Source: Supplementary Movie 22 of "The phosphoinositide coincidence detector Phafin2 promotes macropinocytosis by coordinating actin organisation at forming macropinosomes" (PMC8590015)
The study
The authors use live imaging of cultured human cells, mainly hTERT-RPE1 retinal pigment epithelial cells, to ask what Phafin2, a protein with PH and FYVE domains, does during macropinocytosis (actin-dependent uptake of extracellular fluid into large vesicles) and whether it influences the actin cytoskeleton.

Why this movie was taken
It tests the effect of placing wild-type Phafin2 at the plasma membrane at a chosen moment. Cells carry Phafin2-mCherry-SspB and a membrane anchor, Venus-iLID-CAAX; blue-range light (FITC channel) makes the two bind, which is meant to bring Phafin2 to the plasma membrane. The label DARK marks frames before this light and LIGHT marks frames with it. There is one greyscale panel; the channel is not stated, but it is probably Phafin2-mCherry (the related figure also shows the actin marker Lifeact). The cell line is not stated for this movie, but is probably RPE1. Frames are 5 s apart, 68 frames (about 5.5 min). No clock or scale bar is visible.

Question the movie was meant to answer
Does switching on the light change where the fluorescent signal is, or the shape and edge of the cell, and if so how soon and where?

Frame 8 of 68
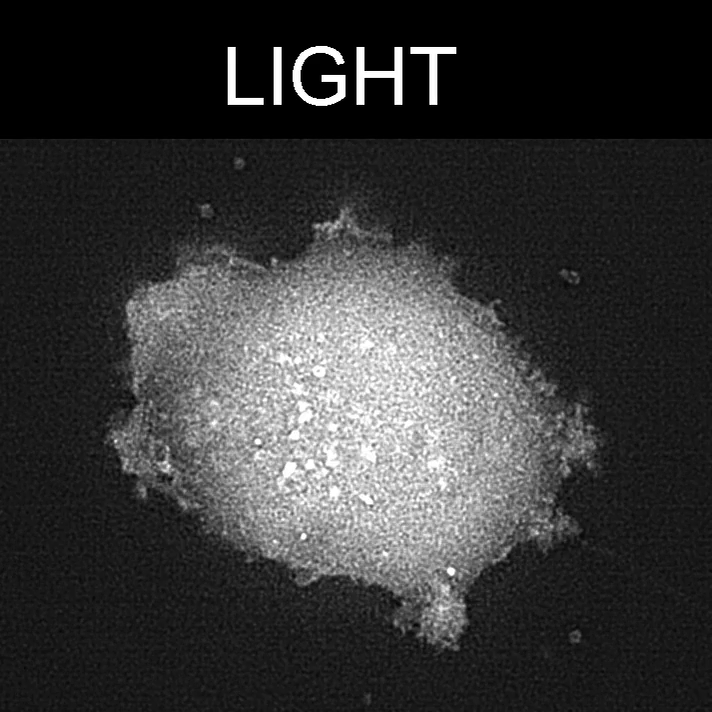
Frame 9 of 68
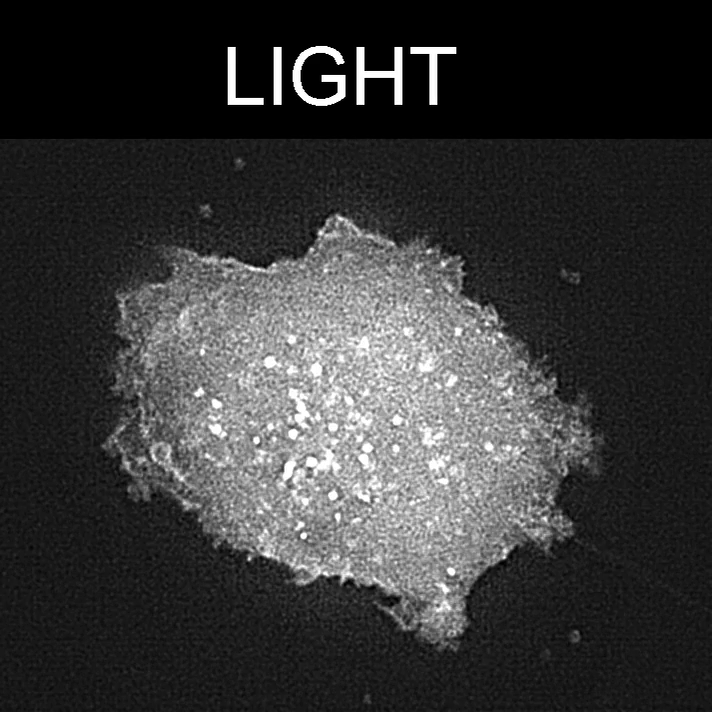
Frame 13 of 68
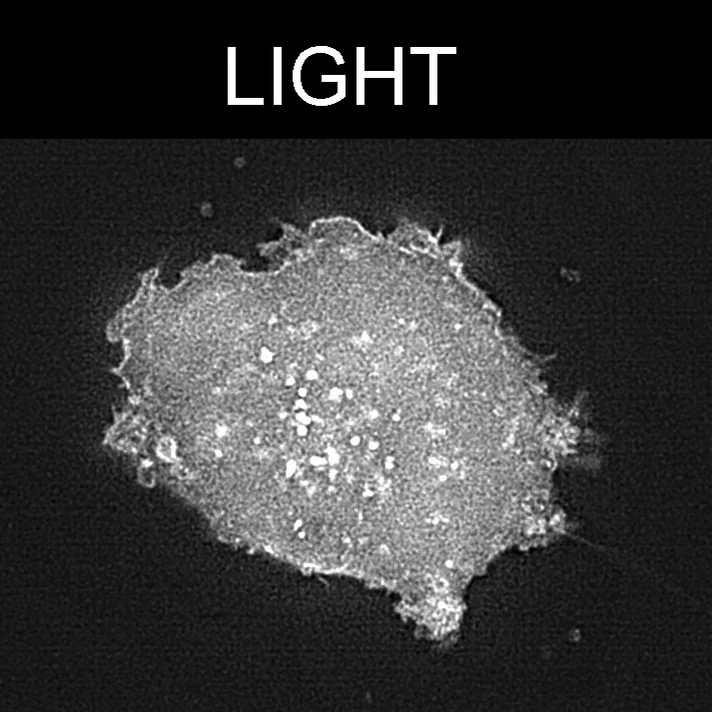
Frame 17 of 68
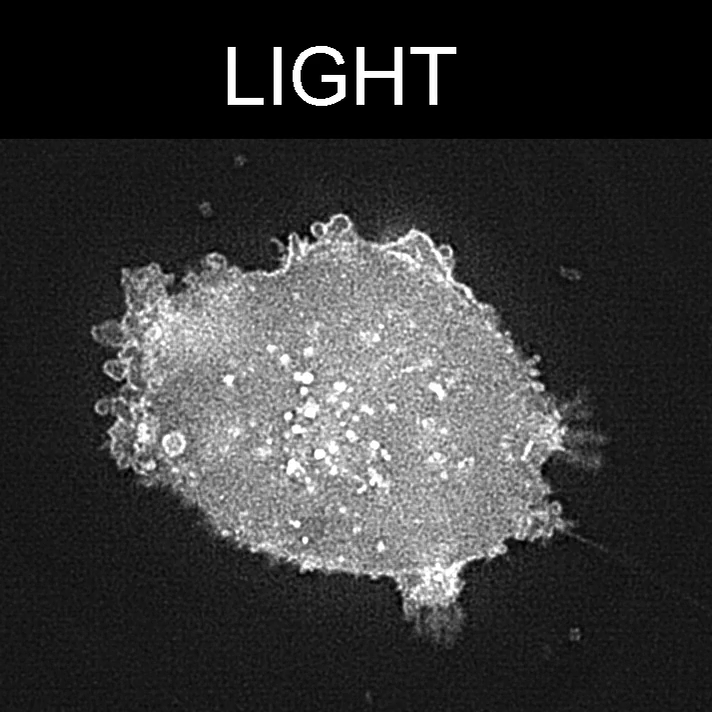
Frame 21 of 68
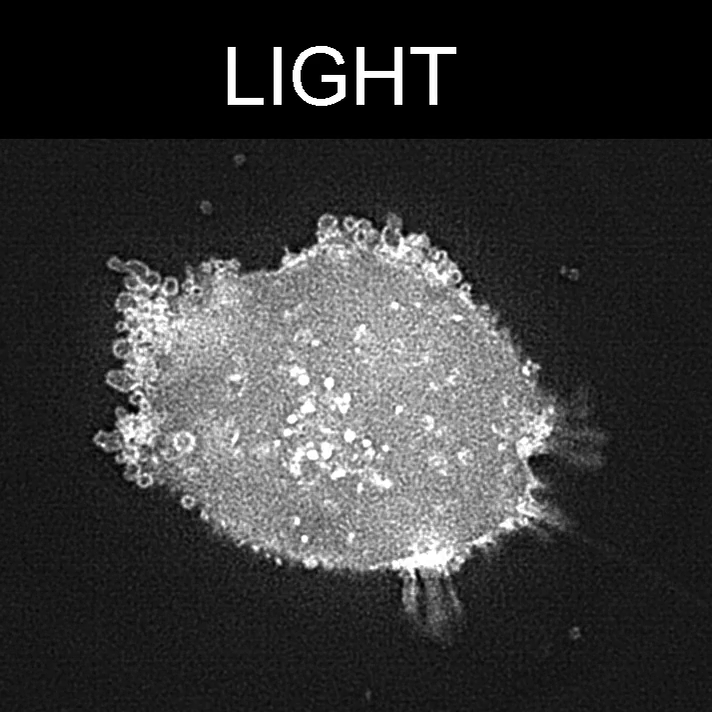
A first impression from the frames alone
Cell-wide recruitment gives a regional response: ruffling lamellae turn into blebs first, while the right and lower projections retract onto fibres. The frames show the outline appearing around much of the margin by frames 9-13. The first obvious blebs (frames 15-18) arise on the left and then the top, where the cell had been ruffling. The right corner and lower protrusion instead pull back and leave fibres with few round blebs. The previously smooth upper-right edge blebs only by about frames 27-30. Established knowledge: blebs need weak membrane-cortex attachment or local cortex rupture, and loss of branched actin can favour blebbing over lamellae. Inference: membrane Phafin2 may act mainly on the dynamic, branched or phosphoinositide-rich actin of ruffles, so prior ruffling would predict where the cortex fails first. Weaker adhesion or more slack membrane on the left could give the same pattern.

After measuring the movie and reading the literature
One signal, different timing around one cell
In one cell, after light pulled the protein Phafin2 to the surface, the mobile left and top fronts blebbed first and shrank later while the ragged right and lower corners shrank first; two other cells also mixed blebbing with shrinking, but did not confirm that ruffling edges bleb first.

First, what could not be shown. The cause of the regional order is untested: there is no local-light experiment, anchor-only control, CK-666 treatment or actin, adhesion or lipid marker in this movie. Ruffling as a predictor is confirmed in 0 of 2 other recruited cells.

The uneven response itself is real in this one cell. Phafin2 shifts from cytosol to margin by frame 9 without a jump in overall brightness. The rim-to-interior ratio rises clearly in 6 of 10 sectors; it does not at the right corner or in the three left sectors. Two cruder rim measures did not show uniform recruitment either. Cell-wide equal recruitment is therefore not established.

By eye, the left has distinct blebs by frames 15-16, the top at 15-16 and the top-right corner at 17. The right corner and lower protrusion withdraw meanwhile, by 13 px at frame 13 and 15 px at frame 15, and by 35 and 61 px at frame 25, leaving fibres with few blebs.

The first description needs two corrections. Small knobs stand on the lower upper-right edge at 15-18, not only from 27-30. And blebbing and retraction are not separate fates: the top collapses onto fibres at 25-28 and the left at 35-38. Seven of 10 sectors finally lie clearly inside their dark position; upper-right and bottom bleb without retracting. Three of 10 sectors stood outside their dark position before blebbing, but left lower, also mobile, did not, and a brighter rim may exaggerate extension.

Earlier ruffling is a weak predictor. Left upper is most mobile and bottom least, as predicted. But the quiet top-right corner blebs early, and the top hardly exceeds the retracting corners. A second activity measure gives no clear order. My bleb detector failed its positive control, so bleb times are unblinded.

Both responses, in different places, occur in the two other inducible cells opened. With rapamycin, the left tip blebs strongly and the ruffled top makes some blebs, then retracts; flanks also bleb. In Movie 24 the Lifeact-rich lower fan mainly collapses while the left flank blebs, against the ruffle rule.

The paper reports blebbing and retraction, shows this same cell in S6f, finds new blebs lacking actin, and proposes inhibited branching. Only regional timing is left, in one cell. Arp2/3 inhibition is known to favour blebs and weaken adhesion, and edge sectors differ in Rho and ERM activity. I favour, at about 45%, a common trigger shaped by local edge state; unequal recruitment is the main rival.

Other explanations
(1) First reader: Phafin2 acts on ruffle actin or lipids, so dark ruffling predicts first blebs. About 15%. For: most mobile left upper is among the first to bleb, least mobile bottom among the last; the paper suggests inhibited branching. Against: quiet top-right corner blebs early; the second activity measure shows no ordering; in Movie 24 the Lifeact-rich lower fan mainly collapses while the left flank blebs. Needs many cells, Arp2/3 and lipid markers, CK-666 and local light; none could be run.
(2) Unequal recruitment or membrane reserve sets the order. About 20%. For: no clear rim rise in 4 of 10 sectors; right corner recruits weakly and has few blebs. Against: bottom rises most but blebs late; lower protrusion recruits well but retracts. 
(3) Visibility and brightness: blebs in thin lamellae are easier to see and a brighter rim inflates apparent extension. About 15% as the main cause. Against: 35-61 px withdrawals and fibres are large position changes. 
(4) Light toxicity or prior polarity alone. About 5%. No anchor-only light movie exists in the set; rapamycin gives the same two responses, against light alone. Prior polarity remains possible.

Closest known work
Nearest: PMC8590015 (source, opened): same blebbing, retraction and Arp2/3-like idea; left as new is only the regional order in one cell. 
PMC4072770 (opened passages): Arp2/3 inhibition removes persistent lamellipodia, increases blebbing, weakens cortex-membrane coupling and adhesion; different trigger, no regional order in the passages read. 
PMC11378911 (opened passages): Rho is absent in protrusions and active in retractions, where ERMs increase actin-membrane attachment; a general reason why edge sectors differ, no Phafin2. 
Abstract openings only: PMC5532237 (cell geometry predicts bleb sites in Dictyostelium), PMC7028084 (lower Arp2/3 triggers T-cell blebbing), PMC12113259 (basal GEF level decides retraction or protrusion).

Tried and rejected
Automatic ring detection: noise at low thresholds, missed obvious blebs at stricter ones; failed its positive control, so its onset correlations are not evidence either way. Knob area: too noisy at ragged corners. First low mask outlined background. Sector rim ratios in checks did not show uniform recruitment (a check's fell in most sectors, a check's ranged from -0.22 to +0.27); they used poorer rim masks, and a check replaced them, but the disagreement is a caution. No valid statistical test of ruffling as predictor was obtained.

